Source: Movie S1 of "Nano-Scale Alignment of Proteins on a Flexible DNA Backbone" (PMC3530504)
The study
The authors build a DNA backbone from six synthetic DNA strands, designed as five 26-base-pair double-stranded segments joined by short single-stranded linkers of three thymines. A protein can be attached to the 5' end of each strand. They test whether the parts assemble and how the attached proteins behave.

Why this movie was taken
It is part of the direct imaging of the assembled product. Six conjugates of superfolder GFP (sfGFP) and DNA were mixed and hybridised, put on freshly cleaved mica and imaged in buffer (10 mM Tris-HCl, pH 7.4, 2 mM MgCl2) by high-speed atomic force microscopy in tapping mode. There are no cells and no fluorescence is recorded; the image is surface topography. No colour scale is given, but in such images brighter usually means higher. Single panel, 80 × 80 nm scan area (about 1 nm per pixel), 145 ms per image; the file repeats images, with about 81 distinct ones in 324 frames. No clock is printed.

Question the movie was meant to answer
What shape does the assembled product have on the surface, and does its arrangement change over time?

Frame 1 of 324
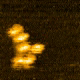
The system is a self-assembled protein–DNA complex: six sfGFP molecules, each attached to the 5' end of one DNA strand, are brought together by base pairing. Each 26-base-pair segment should be a stiff rod about 9 nm long, because duplex DNA hardly bends over that distance. The single-stranded three-thymine linkers should act as flexible hinges, and the protein attachments may add further freedom. In the buffer, Mg²⁺ probably bridges negatively charged DNA to negatively charged mica, holding the complex loosely enough that it may still move. The experiment asks whether six proteins assemble together, and whether the hinges let them rearrange.

The complex now lies as a compact, bent cluster about 45 nm long, with five or six raised lobes: two at one end, a middle pair with one lobe projecting sideways, and a wide far end that probably holds two. That count fits a complete or nearly complete assembly, and most neighbours sit roughly 8–14 nm apart, compatible with segment-length spacing. The lobes are probably sfGFP, broadened by the tip beyond the protein's 2–4 nm dimensions. The DNA is not resolved as a separate strand, so the path connecting them is uncertain. The bend suggests flexed hinges, but one image cannot show motion.

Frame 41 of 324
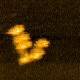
The complex flexes without coming apart: over about ten images, or 1.5 s, one half swings while the other barely moves. The three sfGFPs of one arm keep their places within 1–2 nm, so that arm is probably held more firmly on the mica. The other three rearrange in two stages. The pair at the bend spreads first, from about 6 to 11 nm apart within one or two images, and ends near 12 nm. The free-end sfGFP stays about 13 nm from the third protein for the first 0.7 s, then moves to about 17 nm, falls back to 14–15 nm, and reaches 20 nm only in the last image, opening the fold into a V. The fourth sfGFP, at the bend, was streaked in several images, meaning it moved while being scanned.

This motion clarifies the order. The sideways lobe I described as part of a middle pair is more likely the end of a folded chain of six, joined to its neighbour at the bend. Lower material between the third and fourth lobes may be duplex DNA. Thermal motion at the thymine hinges probably drives the opening, though tip nudging cannot be excluded.

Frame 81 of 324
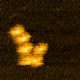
The hinged complex folds part of the way back, so the opening of the V was reversible, as expected if thermal motion flexes the thymine linkers. The main closure comes early: within about 0.3 s the free-end sfGFP moves from 20 to about 13 nm from the third protein. It does not then hold still, but wanders between about 14 and 17 nm and ends near 15 nm. Just before the end, the last three sfGFPs briefly form a curved row, with the free end dropping about 5 nm toward the fifth, and most of that is undone one image later. The bend pair draws together from about 12 nm to mostly 9–11 nm, and is poorly separated at the end. The fourth sfGFP smears along scan lines in several images, so it is probably the least firmly held on the mica.

The first two proteins stay within about 1–2 nm, which rules out simple drift of the whole image. The third, however, moves 3–4 nm toward the bend, so my earlier picture of a fixed three-protein arm was too strict. All six lobes still appear to be present. Early on, lower material again linked the third and fourth, consistent with duplex DNA; crowding then hid it.

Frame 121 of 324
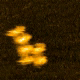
The complex now runs through a full open-and-fold cycle, showing how freely its end segments pivot. Within about half a second, the last three sfGFPs swing into a nearly straight diagonal row, with neighbours about 9–11 nm apart, and the free-end protein moves from about 13 to 17 nm from the third. In the next image the fifth and free-end proteins merge into one elongated lobe. Two or three images after the row, the arm has folded back: the third and free-end proteins come to roughly 8–10 nm, then remain side by side at about 11–13 nm. The straight row supports the chain order I proposed.

Lower material between the third and fourth proteins persists through several of these shapes, as duplex DNA would, whereas the third and free-end proteins meet only intermittently. Their contact is therefore probably folding, with tip broadening merging them, rather than stable binding. The third protein rocks back and forth by about 4–6 nm, while the first two hold nearly still, so mica anchoring is probably strongest there. Random thermal hinging best fits these reversals, although tip forces may contribute.

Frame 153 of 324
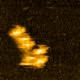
The complex stays folded for this 1.2 s, and its flexibility shows as local jitter rather than another full swing. The free-end sfGFP stays beside the third, about 12–14 nm away, with their contact thinning and re-forming, which still suggests proximity rather than binding.

The clearest change comes in the last two images: the third sfGFP shifts toward the second, shortening their spacing from about 9–11 to 6–7 nm, and a gap opens between it and the free end. It looks smeared in the first of these images and is compact in its new place in the second, so it probably moved during that earlier scan. Six to seven nanometres is less than one 9 nm duplex, so sfGFP probably pivots on its attachment, or the DNA tilts; lobe spacing is not a strict ruler for the rods. Lower material, consistent with duplex, remains between the third and fourth proteins.

The fourth sfGFP ends as two offset streaks, so it probably jumped within one scan, faster than the 145 ms image time. The six lobes remain together, supporting intact base pairing.

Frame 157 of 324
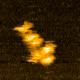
The complex barely changes between these two successive images; it is the scanned area that jumps. Five of the six lobes appear displaced by about 6–9 nm in nearly the same direction with the fold preserved, but a faint feature fixed on the mica beside the complex is displaced by the same 8 nm. The assembly therefore did not slide, and this step says nothing about how strongly Mg²⁺ holds it. With the common offset removed, the third to fifth sfGFPs and the free end lie within about 1–2 nm of their earlier places, and the third and free-end proteins are still about 14 nm apart, so this is not another hinge swing either.

What remains is small and internal. The first sfGFP lies about 3 nm from its expected place and appears streaked and split, so it probably jumped during the scan, while the fourth stays smeared though its main peak has not moved. The third protein keeps the place beside the second that it had just taken, so that approach outlasts one image. Lower material still links the third and fourth proteins, and all six lobes remain together.

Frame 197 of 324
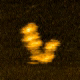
The complex opens from a crowded fold into a U, and its first sfGFP also proves mobile. Over about 1.5 s that protein moves roughly 6 nm, with some back-and-forth on the way, while the second and third end almost where they began. Its spacing from the second falls from about 12 to 8 nm, leaving the first three proteins in a compact row. My earlier idea that mica holds this end most firmly now looks wrong; the second and third are the steadier pair here. A pivot at the thymine hinge or the protein attachment would explain the move.

The free-end sfGFP first comes within about 11 nm of the third, swings out to 17 nm in the next image, partly returns, and only in the last half second or so settles at about 17–18 nm with bare mica between them, again favouring transient proximity over binding. Lower material still bridges the third and fourth proteins, and a bridge between the fifth and free-end proteins is now clear too, probably duplex DNA, which strengthens the proposed chain order. The fourth sfGFP is nearly lost as a faint streak early on, becomes compact in several images, then smears again, so its hold on the mica is probably intermittent.

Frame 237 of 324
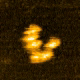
The complex holds its open U for the whole 1.5 s, while individual sfGFPs move around that shape. The free-end protein stays mostly 17–19 nm from the third, once swinging out to about 22 nm for a single image, with bare mica between them, so the two arms do not refold. This is the longest quiet spell for that end, and probably means its contacts with the mica happened to last.

The fourth sfGFP is the most mobile. It is compact beside the fifth, then jumps outward within about 0.3 s to roughly 16 nm away as a faint streak, and returns over the next half second, coming within about 6 nm before ending near 9 nm. Lower material, probably duplex DNA, remains between it and the third protein, so the sfGFP apparently swings on a flexible tether without the chain breaking.

The first sfGFP also swings away from the second, from about 8 to 11 nm, then back to 7–8 nm, so its earlier move looks like part of a fluctuation. The second and third remain steadiest, though they merge into one lobe for an image, and all six lobes persist.

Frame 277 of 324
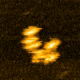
The complex keeps its U shape for another 1.5 s, so the quiet spell has lasted about 3 s, and the motion is now concentrated at the bend. The third and free-end sfGFPs remain about 18 nm apart on average while the fourth and fifth rearrange between them. That pair spreads from about 9 to roughly 13 nm midway, exposing a broad patch of lower material, probably duplex DNA, next to the third protein. It then merges into a short bar, separates to about 9 nm, smears together again and separates once more, all within half a second, so the merged form is a passing state rather than a bound one.

In the last two images the fifth sfGFP sits about 6–7 nm further out, close to the nearly stationary free end, yet remains roughly 10–12 nm from it. That fits pivoting about a joining segment rather than stretching or breaking. The fourth is finally smeared, and a separate streak beside the third may be this protein caught mid-jump or DNA. The first three sfGFPs only jitter, and all six appear to remain, although the fourth is hard to place. The arms are probably held by mica while the hinges and protein tethers at the bend stay free.

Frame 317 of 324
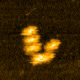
The complex holds its U for another 1.5 s, about 4.5 s in all, while its bend opens and closes again. Within the first half second, the fourth sfGFP separates clearly from the fifth and swings in to about 8 nm from the third. The fifth meanwhile sits about 12 nm from the fourth and 17 nm from the free end, leaving a gap there. The fourth and fifth then draw together into one elongated bar that lasts through the final 0.7 s or so. The bar is longer than a single lobe and at times shows two peaks, so it probably contains both proteins, too close for the tip to separate.

Lower material reappears between the fifth and free-end sfGFPs after the gap, so the chain probably never broke there; duplex DNA may simply have been poorly resolved. The first three sfGFPs settle into a row spaced about 8–9 nm apart, while the free end stays nearly 20 nm from the third. Mica contacts probably stabilise both arms, leaving the bend to fluctuate through its hinges and protein tethers.

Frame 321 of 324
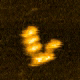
The complex keeps its U over this single 145 ms image step, and the only clear change is within the bend. The bar there now shows two peaks about 9 nm apart, which supports reading it as the fourth and fifth sfGFPs rather than one elongated protein. A small pivot of either protein would be enough to separate them, although one noisier image could also have hidden the second peak before. A streak at the fourth protein's outer edge suggests it still moves during scanning.

Lower material joins the fifth and free-end sfGFPs more distinctly, and a fainter band lies between the third and fourth, both probably duplex DNA. The first three proteins shift by only 1–2 nm, within jitter, and the free end remains about 20 nm from the third.

All six lobes can therefore be placed near the movie's end: the assembly has stayed together while its shape fluctuated, as stiff duplexes joined by flexible linkers should.

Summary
Base pairing should hold six sfGFPs in a chain: 26-base-pair duplexes act as roughly 9 nm rods, while three-thymine linkers and protein attachments provide flexibility. The six lobes fit six proteins, though the images do not identify them chemically. At 0 s the complex lay folded. By about 1.5 s its free-end arm had swung open, by 2.9 s it had partly refolded, and before 4.4 s it passed through another open-and-fold cycle. It then stayed folded to about 5.7 s. The 7–8 nm jump of the whole complex at that moment was not a slide: a faint feature on the mica jumped with it, so the scanned area moved and the fold was kept. By 7.1 s the complex had opened into a U, which persisted to the end at about 11.6 s while the bend proteins kept rearranging. The lobes stayed together throughout, although crowding or smearing sometimes made individual proteins hard to place. Thermal motion, limited by changing mica contacts, probably drives these changes, but the scanning tip may contribute; in other systems it can disturb even strong protein–ligand binding (PMC7496922).

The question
The product looks like a flexible, bent chain of six lobes rather than a rigid rod or fixed cluster, and its arrangement changes within hundreds of milliseconds. Frames 1 and 121 show folded forms, and frames 277 and 321 a U. Frame 321 shows six lobes most clearly, with a path through them of about 50 nm, near the length expected for five duplexes plus linkers. The movie answers clearly that the arrangement changes, and partly what the shape is. DNA is only suggested by lower bridges, so the chain order is inferred; this is one complex, on a surface, and its shape in solution may differ. The paper's companion movie, S2, shows other lobed assemblies as ring-like clusters and as extended or zigzag chains, which agrees with a flexible chain.

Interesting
1. The fourth and fifth sfGFPs moved most during the late U, while the arms were steadier. Mica may pin segments unevenly. I am fairly sure of the difference, less of its cause. Varying Mg²⁺ and tracking many complexes would test this; varying tapping force would check for tip-driven motion.

2. The third and free-end sfGFPs repeatedly came close, then separated. This could be chance folding or weak sfGFP–sfGFP attraction, since GFP is prone to low-affinity dimers (PMC6471090); I favour chance. Dwell times could be compared with those of a monomer-stabilised sfGFP mutant or an unrelated protein.

3. Spacings are uneven: in frame 321 about 8–9 nm among the first three, but 12–15 nm between the third and fourth and between the fifth and sixth, where lower material shows. Proteins may sit on different sides of the backbone, or linkers may be extended. I am moderately sure of the unevenness, unsure of its cause. Shorter protein tethers or altered linkers, measured across many complexes, would separate these.

